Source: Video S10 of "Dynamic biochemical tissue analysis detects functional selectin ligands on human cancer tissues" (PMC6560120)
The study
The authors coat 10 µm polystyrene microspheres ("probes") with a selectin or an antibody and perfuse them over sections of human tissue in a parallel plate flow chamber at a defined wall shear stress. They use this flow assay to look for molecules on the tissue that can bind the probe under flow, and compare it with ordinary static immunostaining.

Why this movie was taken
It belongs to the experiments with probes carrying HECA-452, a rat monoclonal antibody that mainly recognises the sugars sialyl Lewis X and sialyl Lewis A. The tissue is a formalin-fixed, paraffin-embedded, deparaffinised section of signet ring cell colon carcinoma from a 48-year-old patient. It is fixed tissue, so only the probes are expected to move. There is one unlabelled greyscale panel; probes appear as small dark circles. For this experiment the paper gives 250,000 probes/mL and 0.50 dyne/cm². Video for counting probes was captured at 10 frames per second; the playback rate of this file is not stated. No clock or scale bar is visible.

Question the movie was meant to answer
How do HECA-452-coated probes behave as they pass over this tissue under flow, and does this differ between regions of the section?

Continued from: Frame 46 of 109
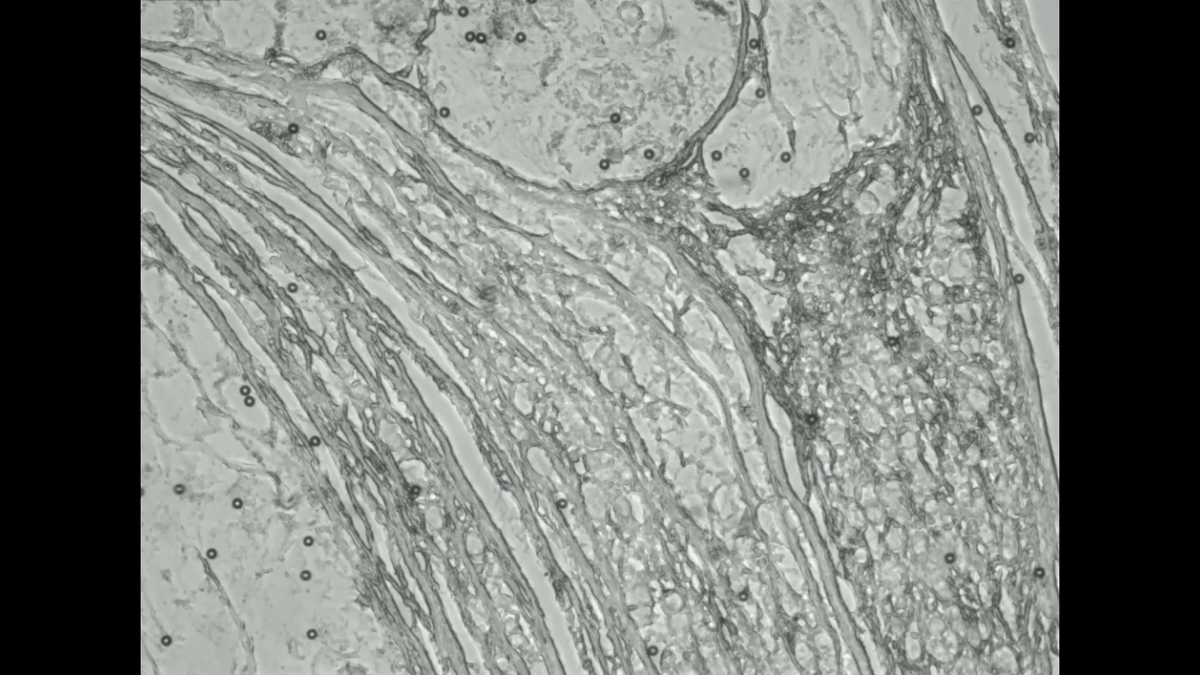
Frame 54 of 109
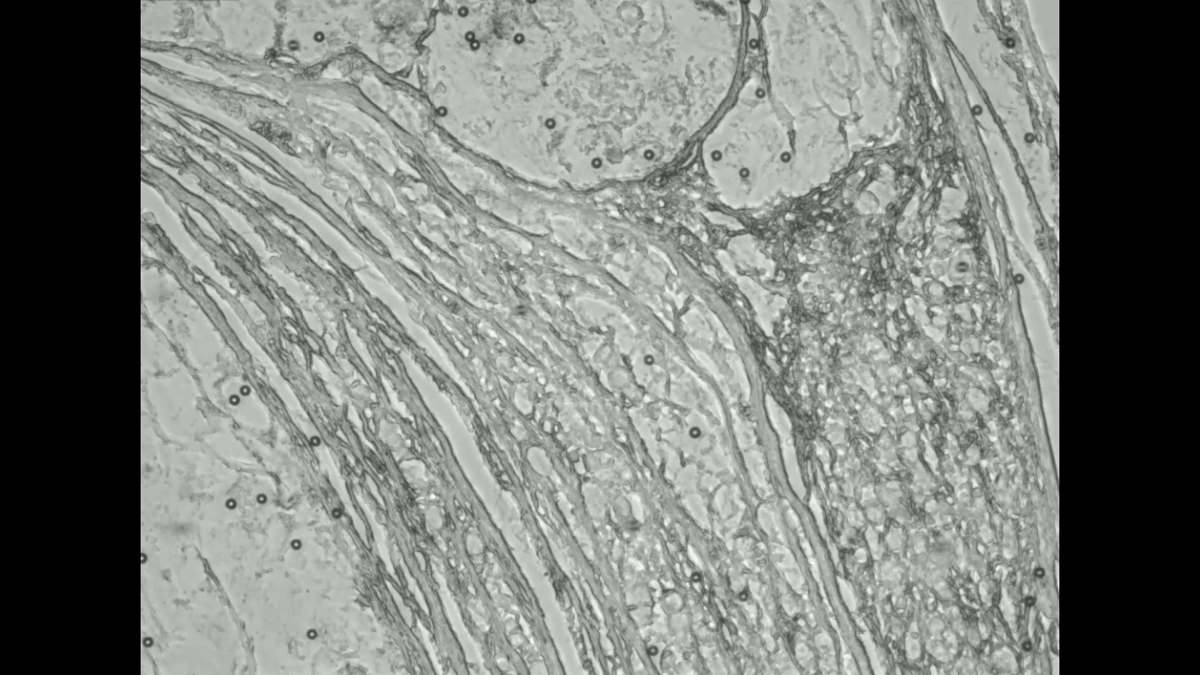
Capture in the far pale area now looks abrupt. A probe crossing the bands at nearly three diameters per frame arrives beside a tissue strand there and drops within about a frame to a few tenths of a diameter or less, at the very spot where another probe stopped before frame 13. That repetition points to a fixed feature of the tissue, either a patch of dense HECA-452 sugar or the strand as a brake. Others pass through uncaught.

The second newcomer shows that early capture is reversible: in the large compartment it nearly stops for several frames, then breaks loose at about two diameters per frame, probably held by too few bonds.

Touching probes are not rigidly stuck. In the far pale area the trailing probe swings around its fixed neighbour and separates downstream; in the large compartment another slips partway around its partner. Bound probes can evidently shift contacts under flow.

In the stroma, one probe slows from about two and a half diameters per frame to under half in the same pale pocket, and on nearly the same path, as the earlier one, while its neighbour sweeps on. Local sugar or relief could explain this, so the stroma is again not uniformly non-adhesive.

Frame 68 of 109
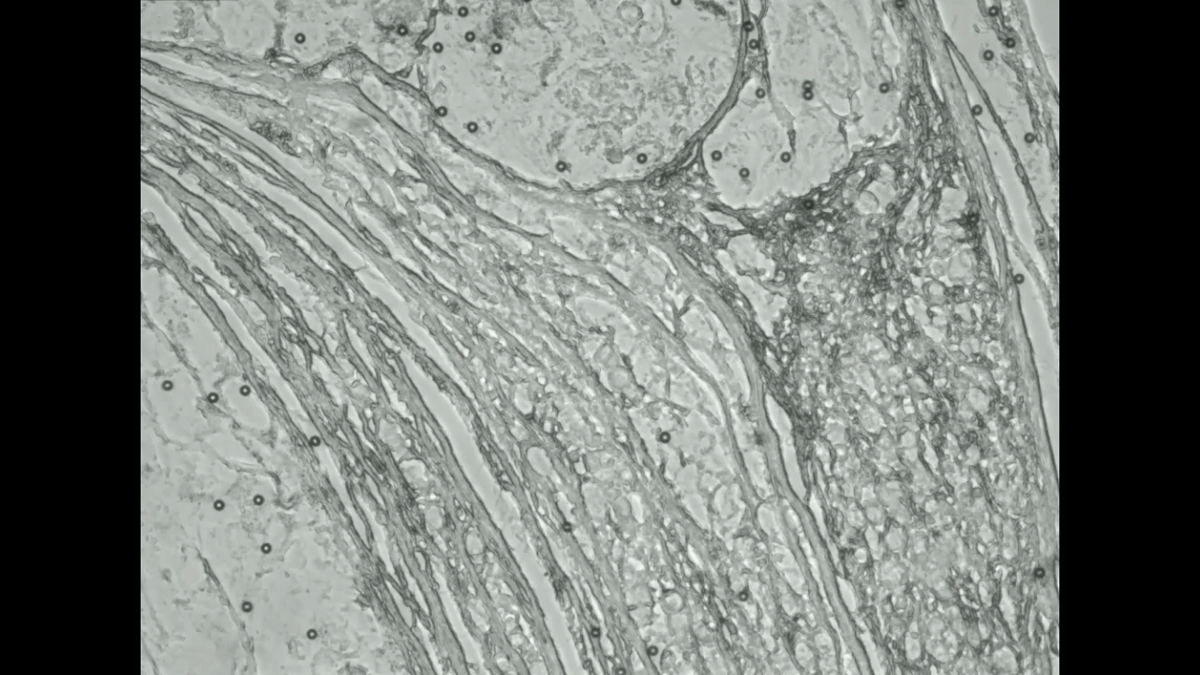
Bonds are slipping on held probes while others stay caught, so adhesion remains dynamic. In the far pale area, a probe that had stayed put lets go, moves at up to 0.9 diameter per frame, then slows to about a quarter, as if lost HECA-452 bonds were being replaced. A neighbour creeps about a diameter and then arrests, and the probe caught beside the strand stays there throughout. In the large compartment, the second newcomer's escape is brief: it brakes from two diameters per frame to about 0.2 within a few frames, then creeps, so the same probe is caught twice in one compartment. A close pair parts as one partner slides downstream while the other holds, and a long-held probe near the lower rim quickens to about one diameter per frame as it reaches a small fleck of tissue.

The stroma can also sustain slow travel: the probe in the pale pocket keeps creeping at about 0.2 diameter per frame, slower than the earlier one there. Exposed sugar is plausible, though relief is not excluded.

A touching pair enters the small compartment together at over three diameters per frame, unslowed, while three bound probes hold. Probes keep leaving the presumed signet ring cells without accumulating there.

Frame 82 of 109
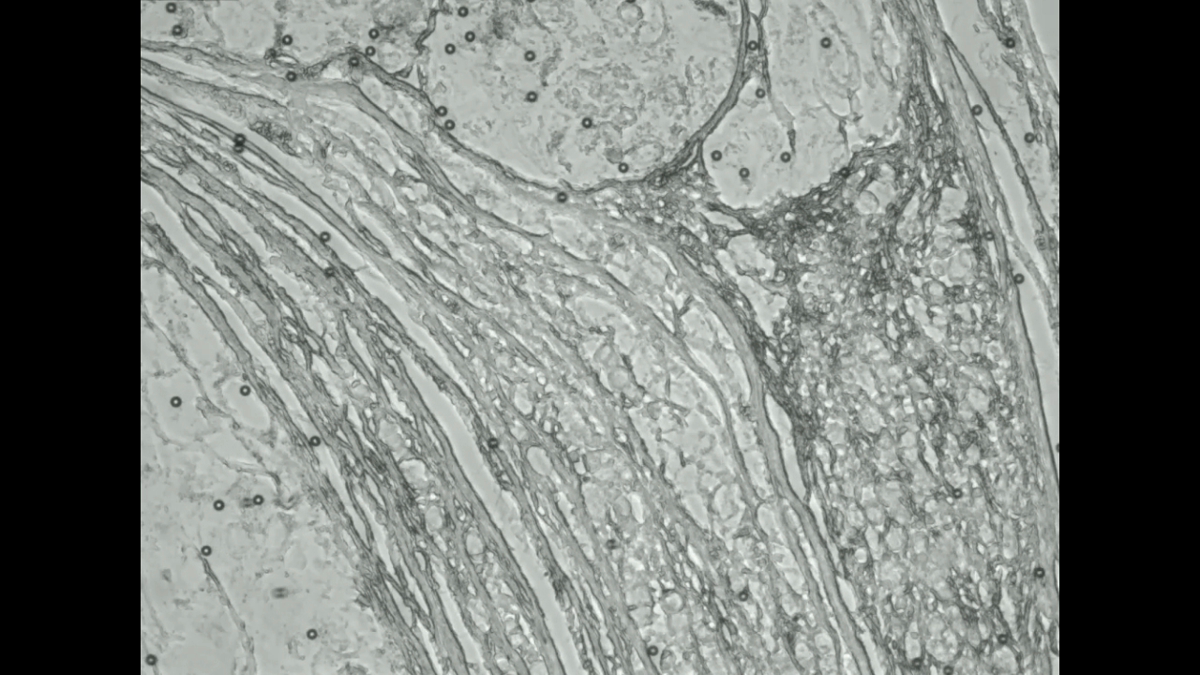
Two slow probes lose their hold. In the stroma, the probe in the pale pocket creeps in short steps, about two diameters in all, to the strand where the earlier one let go, pauses and releases, soon travelling at over three diameters per frame. Two probes sharing one path and one exit point to a local patch, of sparse sugar or of relief, more than to chance. In the large compartment, the long-held probe that had begun to quicken passes the fleck near the lower rim, reaches over two diameters per frame and crosses onto the bands.

Others are caught. One arrival in the large compartment brakes from over two diameters per frame to about half, and another, having crossed that compartment, brakes to about 0.4 within a frame in the pale area just downstream of it. Several others cross at about three or more. The touching pair sweeps through both compartments and onto the bands at over three. As it passes a nearly stationary bound probe, that probe begins creeping at about 0.3 diameter per frame toward its held neighbour. Disturbed flow or contact may have broken bonds, but the timing could be coincidence.

In the far pale area, two creepers advance about three and five diameters while others hold. The three lower probes in the small compartment remain fixed, consistent with multiple bonds.

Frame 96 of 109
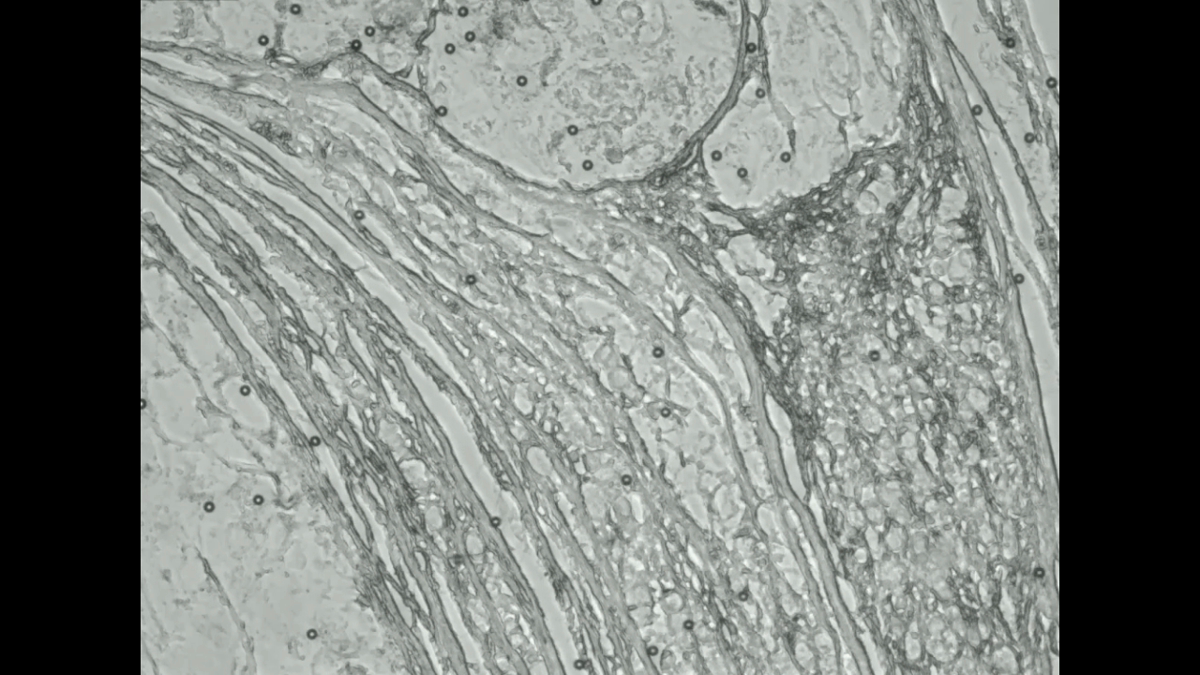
Capture and release occur side by side. A probe crosses the small compartment at nearly three diameters per frame, past probes held there, then brakes in the large one from about two and a half to half and finally about 0.1. HECA-452 bonds probably build up as it meets denser sugar, though mucin relief could help. Two other probes cross the same compartment uncaught, so capture remains a matter of chance.

The probe creeping beside its held neighbour there, the second newcomer that had been caught twice, breaks loose, reaching about three diameters per frame over the stroma without recapture. In the far pale area, the faster creeper quickens past a strand tip to nearly one diameter per frame, slows again and leaves the field; few bonds probably held it.

Elsewhere, creepers in both mucin-like areas advance from under one to about three diameters, while firmly held probes stay. Of the probes still fixed outside the compartments, one on the lower stroma and three in the strip beside the meshwork sit where the human IgG run also shows probes, so they are probably residue. Moving probes keep crossing the presumed signet ring cells uncaught.

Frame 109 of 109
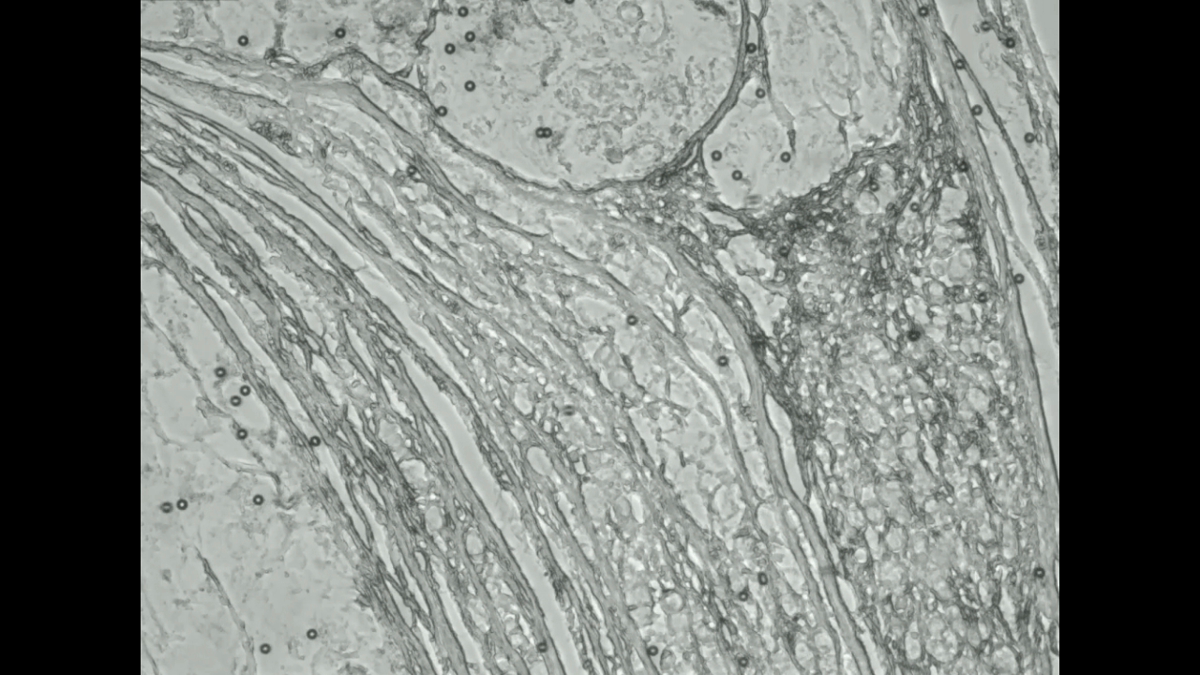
Adhesion stays regional but reversible to the end. In the large mucin-like compartment, a probe creeps nearly two diameters, breaks loose at over two diameters per frame, then crosses onto the bands at about three. It lets go well inside the rim, at the same small fleck of tissue where another probe was released around frame 68, so a fixed local feature, either an edge of the sugar-rich patch or a change in relief, explains it better than random bond failure. A second release comes from the pale area just downstream, where a long-creeping probe slips and regains about three. Two others keep creeping in the large compartment, by about five and two and a half diameters, probably remaking bonds, while several hold. A newcomer crosses at about three and a half per frame and in the last frame partly overlaps one creeper, so it is probably passing over it; whether it binds is unknown.

In the far pale area, arrivals pass held probes largely uncaught, while one creeper advances about two and a half diameters. One lower probe in the small compartment edges about half a diameter, so it was not wholly fixed.

Probes still sweep over most stroma and the presumed signet ring cells. Overall, HECA-452 probes slow or hold mainly on mucin-like material, where human IgG probes do not accumulate, suggesting patchy accessible sialyl Lewis sugar.

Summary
The tissue is fixed, so its chemistry cannot change. The activity is bonds forming and breaking between HECA-452 on the probes and, presumably, sialyl Lewis X/A sugars left by the tumour. A probe slows when bonds form faster than shear breaks them. Playback rate is not stated, so times are frame numbers.

From frame 1, probes lay over pale, mucin-like compartments, while others swept over stroma and presumed signet ring cells at about three diameters per frame. Capture was seen throughout: in the large compartment and far pale area before frame 13, in the far pale area again around 31 and 51, in the large compartment around 45, 56, 77 and 92, and just downstream of it around 68. It was reversible: probes broke free around frames 14, 36, 68, 83, 97 and 104, regaining passing speed. Two probes, at frames 13–28 and about 51–78, crept across the same stromal pocket and let go at the same strand. Many others crossed the compartments uncaught.

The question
The movie answers this well for behaviour, less well for cause. Probes range from free passage through braking and rolling-like creeping to arrest and release. About 6.6 slow probes per frame lie in the large compartment, over four each in the small compartment with its adjoining pale area and in the far pale area, about one on the whole stroma outside the pocket, and none detected on the presumed signet ring cells despite steady traffic. The human IgG control of this same field shows none slow in the large compartment, which argues against trapping or relief alone, although few of its probes crossed there and they moved about 1.4 times faster. Five fixed probes, in the far pale area, the strip beside the meshwork and the stroma, appear at the same spots in that control and should not count as HECA-452 binding. Rotation is unresolved, tissue identities are unstained guesses, and no sugar-removal control was run with these probes here.

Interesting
Pale compartments hold probes, whereas the presumed signet ring cells catch none. In the P-selectin movie of this field some probes do stop on that meshwork, so it can be reached; its HECA-452 sugar may be sparser or hidden within cells. The contrast is clear, its cause uncertain. Test with HECA-452 and MUC2 staining of the same section, and probes before and after sialidase.

Sites repeat. Two probes stopped at one point in the far pale area (before frame 13 and near 51), two let go at one fleck in the large compartment (near 68 and 104), and two shared the stromal pocket's path and exit. Fixed tissue features, patches of sugar or steps in height, probably set where bonds form and fail. The repetition is measured but rests on pairs. Test by mapping many events onto staining and surface height. In other colon cancer sections HECA-452 also stained scattered lamina propria (PMC5930952), so sugar in stroma is plausible.

Probes creep in uneven steps, stop and detach, and one was caught twice, so an antibody appears to support rolling-like adhesion, as selectins do. Stepping is clear; its bond kinetics are a guess. Test with faster imaging, marked probes to show rotation, varied shear and antibody density, and isotype-control probes at matched shear.

